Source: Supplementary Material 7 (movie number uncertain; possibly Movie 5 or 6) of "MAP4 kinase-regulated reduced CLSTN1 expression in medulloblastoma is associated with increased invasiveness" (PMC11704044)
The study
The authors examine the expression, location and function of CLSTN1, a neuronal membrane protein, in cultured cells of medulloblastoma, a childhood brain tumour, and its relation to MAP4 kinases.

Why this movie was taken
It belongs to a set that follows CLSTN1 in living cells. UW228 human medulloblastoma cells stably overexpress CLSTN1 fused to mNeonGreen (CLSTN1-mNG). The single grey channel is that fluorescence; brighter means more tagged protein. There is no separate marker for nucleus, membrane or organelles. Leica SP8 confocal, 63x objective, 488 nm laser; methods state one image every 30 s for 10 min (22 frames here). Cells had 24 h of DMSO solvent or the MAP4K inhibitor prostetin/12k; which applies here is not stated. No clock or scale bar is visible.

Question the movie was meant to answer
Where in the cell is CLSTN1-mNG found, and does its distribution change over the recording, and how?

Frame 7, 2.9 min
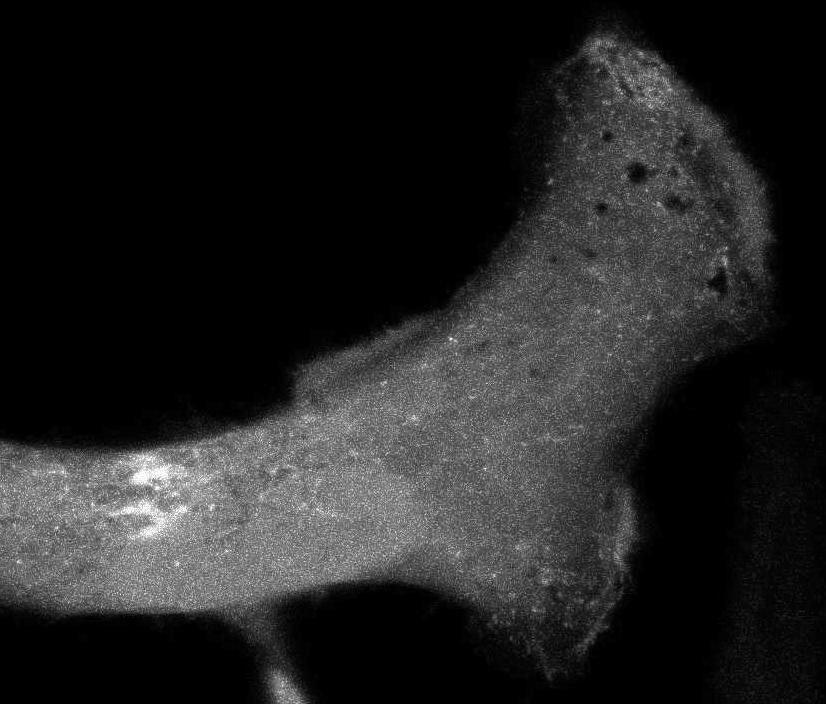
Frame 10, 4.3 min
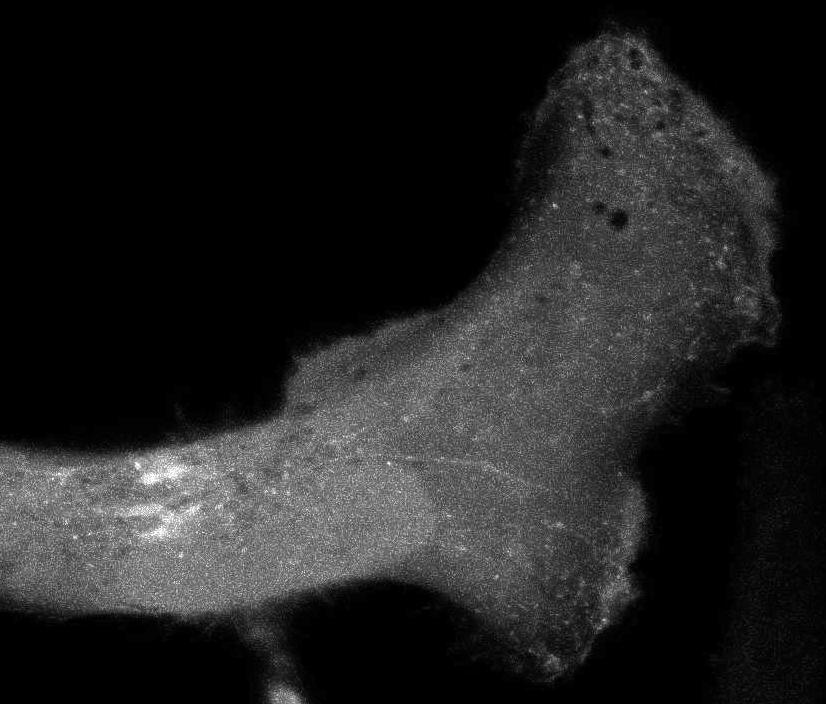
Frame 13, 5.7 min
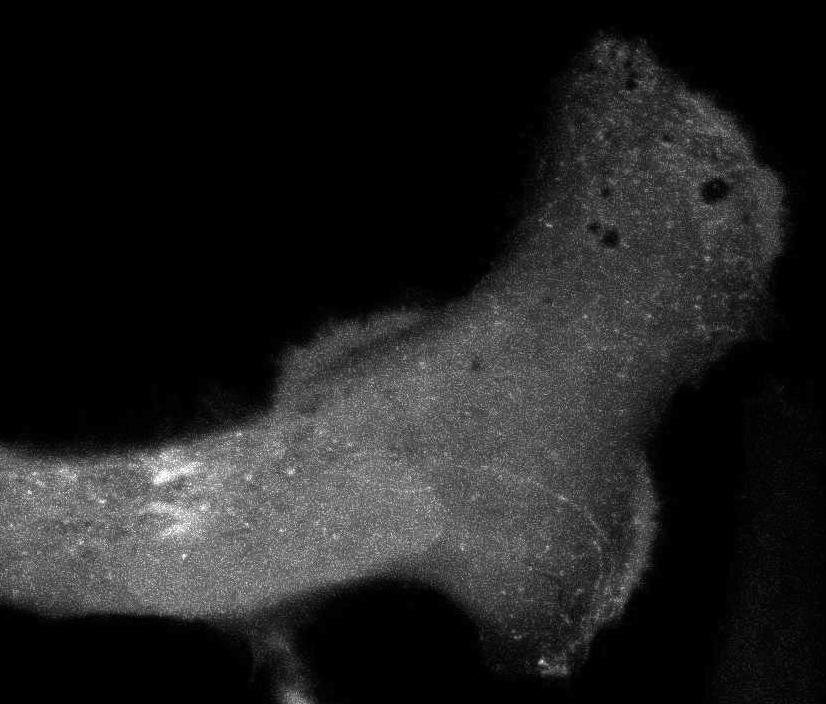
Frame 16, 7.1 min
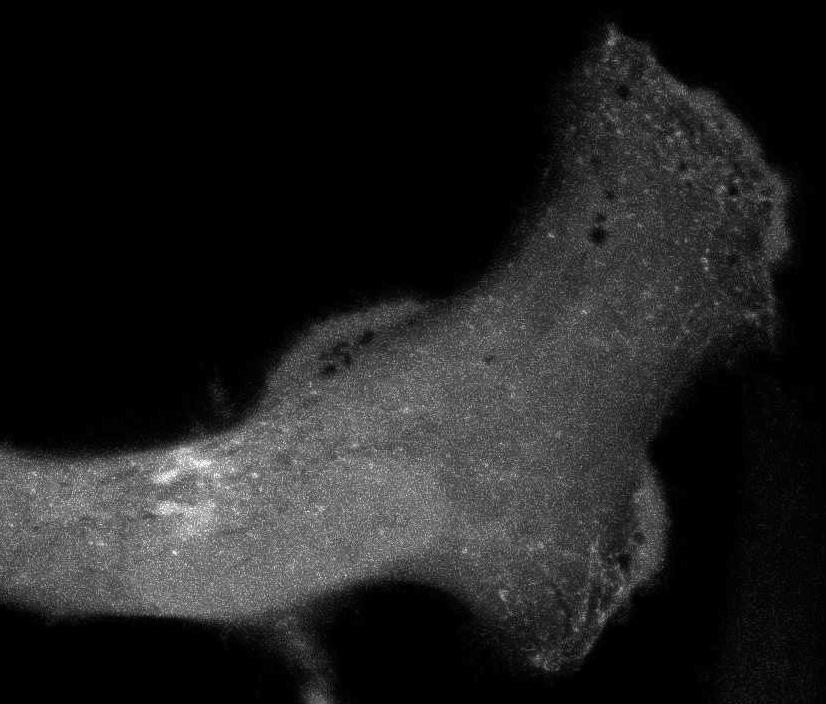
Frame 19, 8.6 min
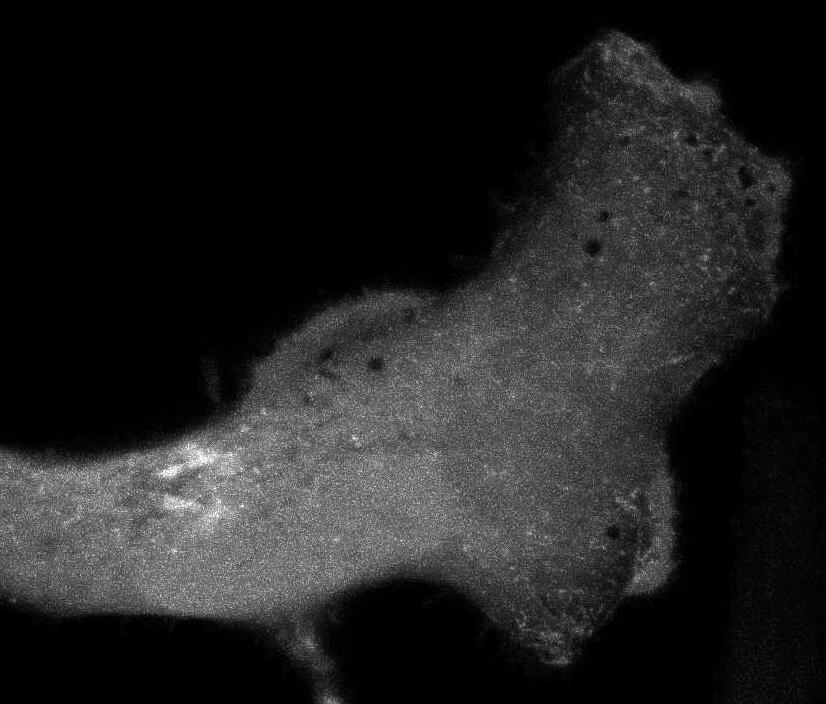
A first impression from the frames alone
A very long, thin CLSTN1-positive line appears, shifts outward and curves along the margin before threads multiply. The line begins faintly at 3.8 min, is clear at 4.3-4.8, reaches and curves along the smaller protrusion by 5.2-6.2, loses its nuclear-side part, and is followed by several threads at 6.7 min. Calsyntenin-1 can bind kinesin light chain (known), so a long tubular carrier drawn along a microtubule is attractive. Its length, sideways displacement and succession by several threads are unusual for a single carrier. They would also fit a microtubule decorated with carriers and bent by flow, or a surface fold (inference). The notes leave its identity open.

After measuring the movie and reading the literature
Long CLSTN1 thread slides from nucleus to edge
In one cell, one hair-thin thread of the tagged protein, about 16 µm long, moves lengthwise along a curved path from beside the nucleus to the cell edge within about two to three minutes, the same kind of outward-moving filament that the authors already describe and plot in another cell.

The first reader noticed a long thin line of tagged calsyntenin-1 between nucleus and smaller protrusion. The line is real: one event in one cell, visible in frames 10-14. An unbroken ridge of 16 µm lies on its path in frames 10 and 11, while 100 tests on shifted paths never exceed 5.4 µm. It is also in the whole-field movie from which this file was cropped. Stage drift and brightness jumps do not explain it.

Two parts of the description do not hold. First, the threads do not measurably multiply: margin thread length in frames 15-16 is 45-46 µm, against 43.5 in frame 4 and 48.3 in frame 12. Second, movement is mainly lengthwise. On one fixed curve the line covers about 2-18 µm in frames 10-11, 12-26 µm in frame 12 and 15 µm to the margin in frame 13. Where frames share a stretch at 5-20 µm, the sideways offset is mostly 0.3 µm or less. The frame-11 tip strays by 1.3 µm and the outer part by 0.5-1 µm, so some bending is not excluded. Loss of the nuclear-side part is most simply the rear moving outward. The line is not detected on this path in frame 9.

The simplest reading is a long membrane carrier, or a train of carriers, moving outward on a microtubule. That reading is not tested here: there is no tubulin or organelle marker, no motor mutant or drug, and frames are 30 s apart. Against it, the line barely moves between frames 10 and 11, a piece remains behind in frame 14, frame 4 has an 8.2 µm streak on the same path, and no Golgi link was found. A surface fold is unlikely but cannot be excluded without a z-stack.

Similar filaments occur in two further cells. In MOESM6 the front moves from 25 to 41 to about 54 µm in three frames, and a second passage follows; in the lower cell of MOESM10 one is seen by eye. Its length is ordinary for these cells.

The source paper already reports this: filamentous structures moving away from the nucleus, three passages in ten minutes, fronts marked in Fig. 4B, microtubule transport proposed. Motif-dependent transport of this protein to the surface is known. This cell is one more example, so interest is low.

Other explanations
1. Train of separate carriers, or successive carriers on one microtubule (about 20-25%): allowed by 30 s sampling, the frame-14 piece and the earlier frame-4 streak on the same path. A statically decorated microtubule is disfavoured because the inner part is lost by frames 12-13.
2. Microtubule bent or swept by flow (about 8%): the frame-11 tip (1.3 µm) and outer offsets of 0.5-1 µm fit it; the mostly 0.3 µm or smaller offset at 5-20 µm does not.
3. Surface fold or ruffle (about 5-7%): near-diffraction width, start over the nuclear rim and lengthwise shift speak against; no z-stack or membrane dye to exclude it.
4. Drift, focus or display artefact (under 2%): checks.
5. Inward-moving endosomal tubule (about 3%): direction is outward.

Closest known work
PMC11704044 (source, opened): nearest. Same construct, cell line and outward filament passages, same proposal. Left as new: only a further cell, a curved path and a measured length; nothing conceptual.
PMC3414480 (opened, passages): Alcadein-alpha (calsyntenin-1) binds kinesin light chain and a WD-motif mutation attenuates transport to the surface; no long tubule tracking in the passages read.
PMC5665954 (opened, passages): long Golgi-connected RAB6 tubules after KIF20A or myosin II block in HeLa; here no Golgi connection detected.
PMC6605799 (opened, passages): post-Golgi carriers use a subset of microtubules to reach focal adhesions; other cargo.
PMC5397401, PMC6896704 (search openings only, not opened): calsyntenin-1 as kinesin adaptor in neurons. The source cites tubulovesicular anterograde transport of CLSTN1 in neurons (its refs 12, 13), which I did not open.

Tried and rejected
Threads multiplying after the line: measured over frames 3-22, rejected as an increase. Golgi connection: none found, but the test is weak in that crowded area. Column-wise lateral tracking: too noisy, replaced by path-following offsets. Unusual length: rejected; hand-ended traces in MOESM6 give about 28-51 µm, with end hooks included, and the automatic path run reaches 36.5 µm in MOESM6 frame 2. The MOESM6 path lies along other filaments, so some of its runs may belong to them.

